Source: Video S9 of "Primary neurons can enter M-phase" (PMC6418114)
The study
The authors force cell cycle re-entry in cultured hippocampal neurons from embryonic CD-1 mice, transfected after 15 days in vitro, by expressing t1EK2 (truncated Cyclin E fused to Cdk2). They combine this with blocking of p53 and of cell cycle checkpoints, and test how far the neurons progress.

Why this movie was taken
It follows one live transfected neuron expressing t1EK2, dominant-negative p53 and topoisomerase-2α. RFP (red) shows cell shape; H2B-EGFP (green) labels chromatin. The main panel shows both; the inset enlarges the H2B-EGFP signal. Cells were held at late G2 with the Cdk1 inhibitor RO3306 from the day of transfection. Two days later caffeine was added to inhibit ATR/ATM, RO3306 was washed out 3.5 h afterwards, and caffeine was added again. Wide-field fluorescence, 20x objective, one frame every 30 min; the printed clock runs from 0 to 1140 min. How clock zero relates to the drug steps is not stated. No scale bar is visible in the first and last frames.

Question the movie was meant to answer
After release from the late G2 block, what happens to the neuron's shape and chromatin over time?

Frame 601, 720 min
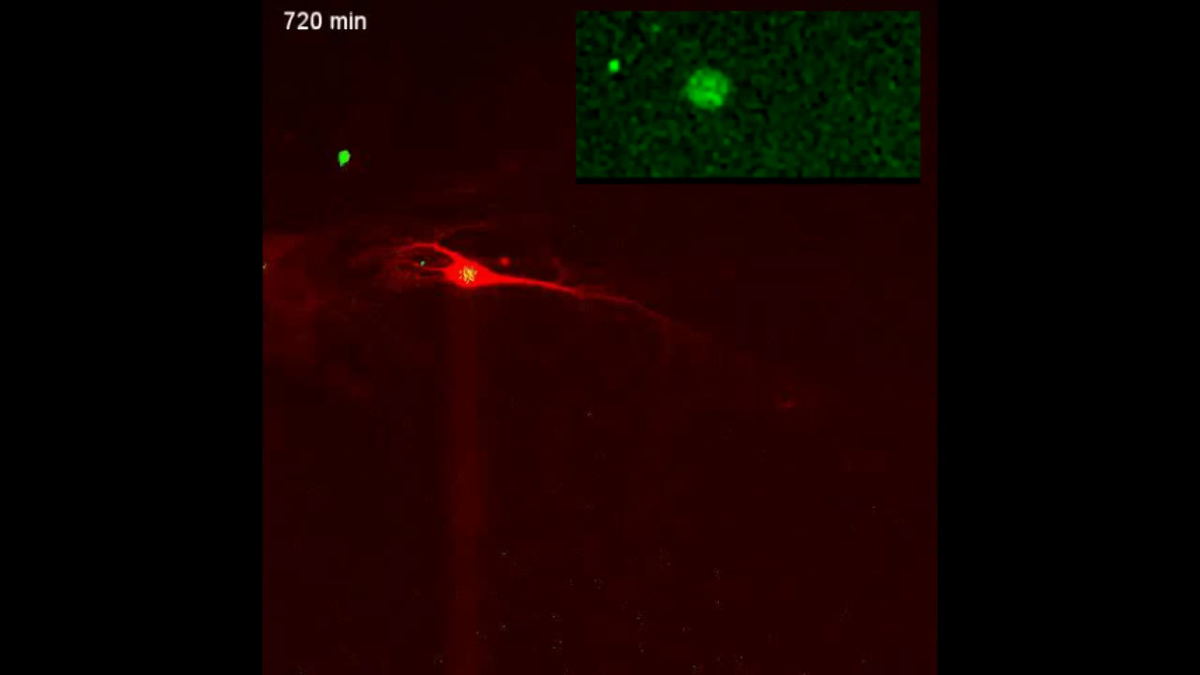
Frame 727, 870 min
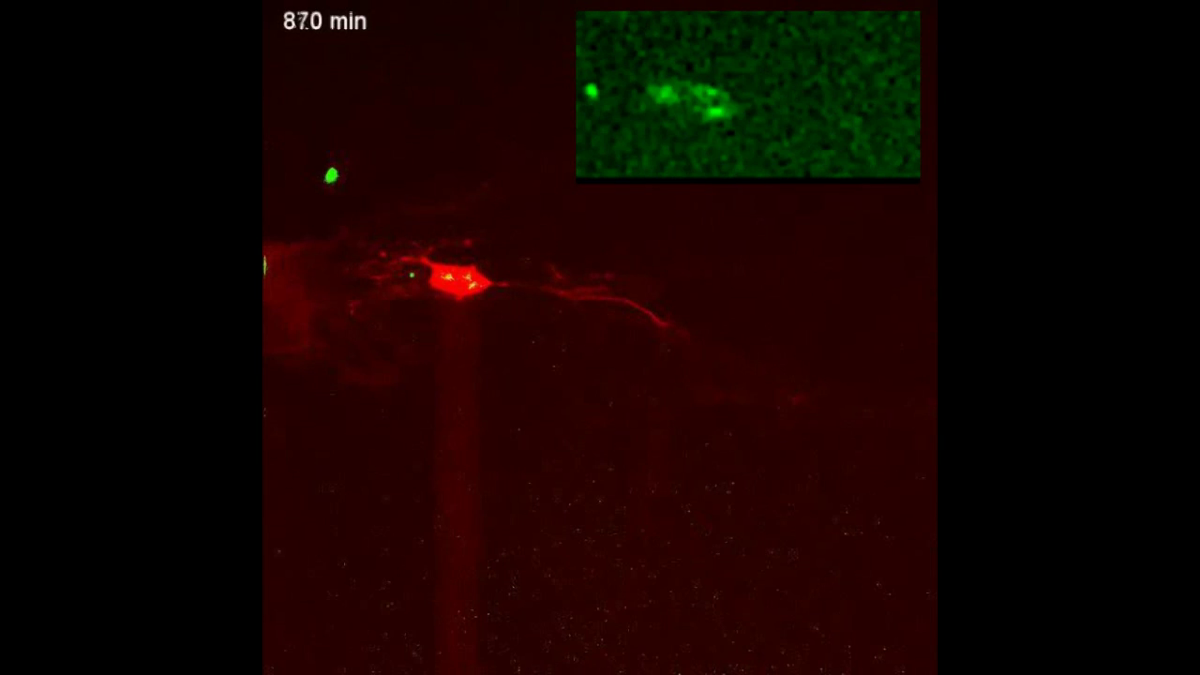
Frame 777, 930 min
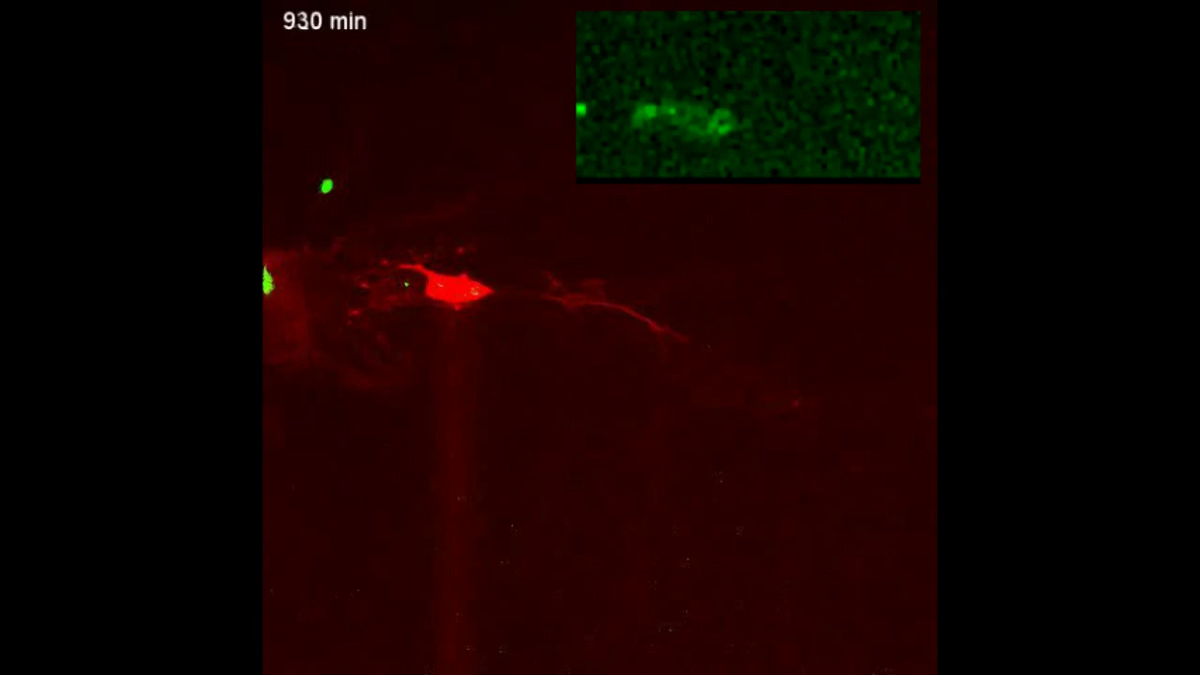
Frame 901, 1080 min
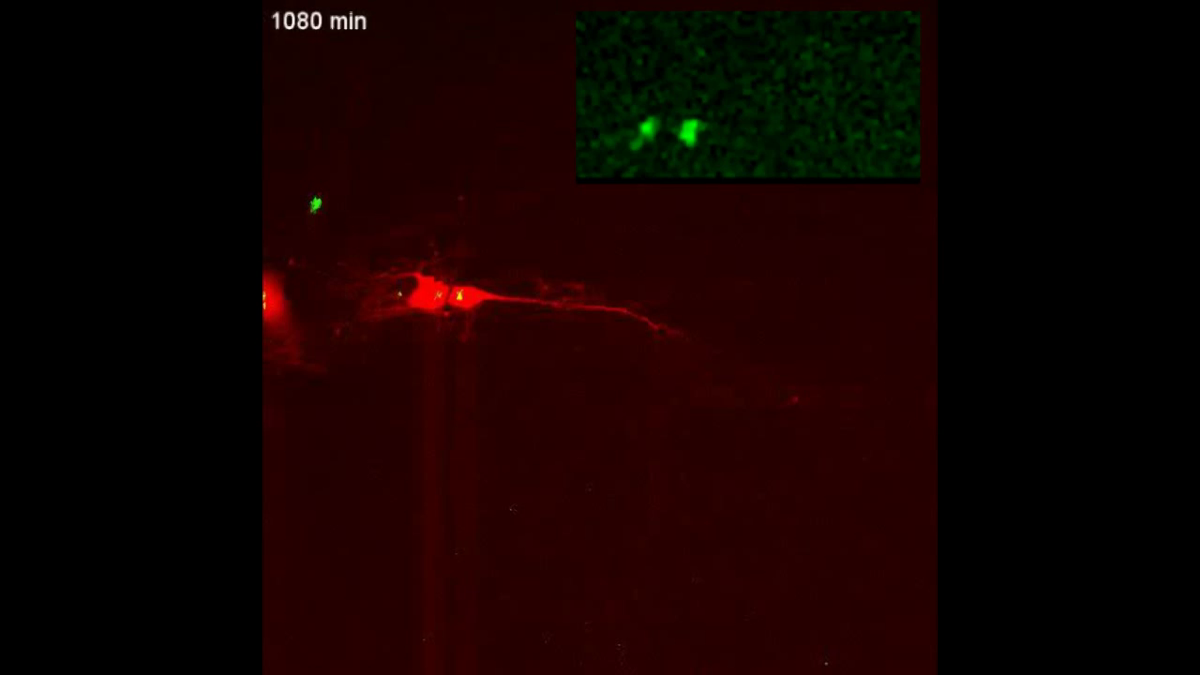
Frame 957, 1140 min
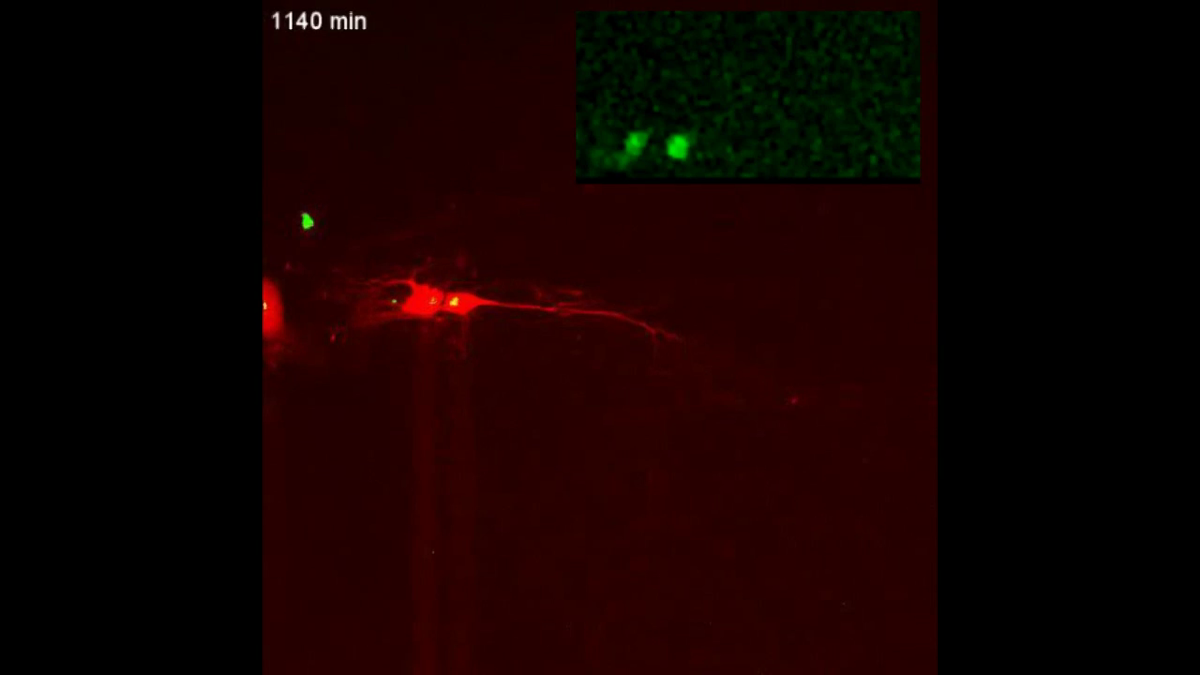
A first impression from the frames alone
The long chromatin band may be a prolonged prometaphase with scattered chromosomes; true segregation may occur only in the single step from 930 to 960 min. Seen: chromatin condenses by 750 min, then for about two hours becomes a dim, uneven band along the soma. Between 930 and 960 min it becomes two bright, compact masses, and a cleft appears in the same interval. My notes called the band a slow anaphase. Established: in unperturbed anaphase, sister sets move apart as compact groups within minutes, and the furrow follows soon after; chromosomes that fail to congress, or that scatter after cohesion fatigue, can lie along a spindle for hours. Inference: the abrupt compaction together with furrowing fits delayed anaphase onset after long failed congression better than a two-hour anaphase. This would change the reading of how far the neuron gets: the weak step would be chromosome alignment, with the cleavage machinery still responding quickly. Disordered anaphase followed by collapse remains possible, since 30 min sampling hides the transition.

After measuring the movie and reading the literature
Neuron's chromosomes scatter two hours, then it cleaves
In one neuron forced to divide, the chromosomes spread into a loose, lengthening band for about two hours and then, within one 30-minute step, gathered into two compact clumps as the cell pinched in two; this may be a stalled mitosis followed by abrupt exit rather than a slow separation, but the movie cannot prove it and the band was already partly in two halves.

First the limits: this is one neuron, the full sequence appears in 0 of 5 other movies opened, and the deciding tests (kinetochores, cyclin B1 or securin, spindle, minute-scale sampling) cannot be run on these files.

What is seen holds up. Chromatin condenses by 750 min while processes thin, then spreads along the soma for two hours: extent 54, 76, 84, 91 and 96 px at 810 to 930 min, with total H2B signal stable. Between 930 and 960 min it becomes two compact masses 41-43 px apart, the midzone nearly empties and the soma is cleft.

Was the band an anaphase? Against an orderly one: peak spacing is static at 51, 48 and 51 px at 840-900 min; the final masses are closer than the peaks at 930 (43 versus 74 px); fainter chromatin lies outside the masses rather than between them; and the soma re-spreads from 54-64 to 79-84 px just after 960 min, which I take as a sign of mitotic exit. In Fig. 5d the left daughter has several small nuclei on its outer side; that they come from chromosomes left outside the main mass is inference.

For an anaphase: a valley 7-13 background SD deep already divides the band at 840-900 min near the later cleft, with a roughly similar signal split, although at 930 the split differs (0.74 right). Extent grows at every step, and by k-means the inward move at 960 is small (56 to 48 px). In S8, the other completed division viewed, two masses exist by 120-133 min but the cleft appears only at 223 min; S7 pulls a dumbbell apart over eight hours. The first reader's argument from normal anaphase timing therefore fails as a rule here. S3, with the proteasome blocked, shows that condensed chromatin can scatter into clumps when anaphase should be impossible, but no long band forms, so this control is only partial.

I keep scattered pre-anaphase mitosis with exit at 930-960 min at about 0.50; slow disordered anaphase 0.35; multipolar spindle 0.10; artefact 0.05. Whether sisters truly separated or chromatin merely gathered on exit is unknown.

The paper calls S9 a completed division and reports the multinucleated daughter; I found no staging of the band, and Fig. 5c omits 840, 900 and 930 min. Scattering followed by exit into separate masses is known in HeLa and RPE1 (PMC3149067). What remains is a possible single neuronal case, and a caution against reading S9 as a clean anaphase.

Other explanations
1. Slow or disordered anaphase from about 810-840 min with a late furrow (about 0.35, raised because the one comparable movie, S8, behaves this way). For: steady lengthening, valley near the later cleft; slow separation in S7; late furrow in S8. Against: static peak spacing 840-900; valley shallower and displaced at 930; cores end closer than the 930 peaks; S7 and S8 masses are compact, S9 chromatin is diffuse.
2. Exit without true anaphase, chromatin gathering into two masses (a sub-case of the main reading, perhaps a third of its weight). For: inward move of cores; precedent PMC3149067; furrow pushing on chromatin after forced exit in Fig. S2h. Against: little chromatin caught at the cleft in S9. Not separable here.
3. Multipolar or broken spindle (about 0.10). For: hollow, multi-peaked right lobe. Against: one axis, two bodies. Spindle not imaged.
4. Defocus, bleaching, contrast scaling or pyknosis (about 0.05). Against: stable integrated signal and debris size; re-spreading bodies; MAP2-positive fixed daughters (Fig. 5d).

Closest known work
PMC3149067 (opened) is nearest: HeLa and RPE1 cells held in metaphase scatter chromosomes along the spindle (164 and 362 min after NEBD with CENP-E inhibitor), persist 10-25 h, then mostly exit by decondensing into two or three masses, or die. Same: scatter, delay, exit into separate masses. Differs: cell lines, a plate forms first, far longer arrest, cohesion loss shown directly. What is left as new: the same appearance in one forced-to-divide neuron, with a cleft in the same step and small nuclei in one daughter; mechanism unproven.
PMC3492190 (abstract only): cohesion fatigue under APC/C inhibition; not neurons.
PMC9066052 (abstract only): misaligned chromosomes outside the spindle zone delay mitosis and raise micronuclei and aneuploidy.
PMC3510051 (abstract only): Drosophila roughex photoreceptor neurons re-enter mitosis without cytokinesis.
PMC6156334 (opened by keyword, no match for mitotic stages): cultured cortical neurons re-enter the cycle and become hyperploid.
PMC6418114 (source, opened): forced neuronal division, band not staged.

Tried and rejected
- Band as bleaching or defocus: rejected by stable integrated H2B and debris size.
- Band as one unsplit mass: rejected; valley 7-13 background SD at 840-900.
- Band as lobes steadily moving apart: undecided. k-means separation rises (23 to 56 px), but k-means also rises for any lengthening band; peaks stay at 48-51 px until 900, then 74 at 930.
- First inset-to-main mapping failed (residual 9 px), replaced by one with about 1 px residual.
- First crops of S3 and S8 missed the nucleus or soma, redone; one soma measurement crashed, redone.
- Valley position as a decisive test: weak, since any bipolar arrangement has its gap near the soma middle.
- Furrow soon after anaphase as a rule: contradicted by S8.
- MG132 neuron as a full positive control: failed, it scatters but forms no axial band.

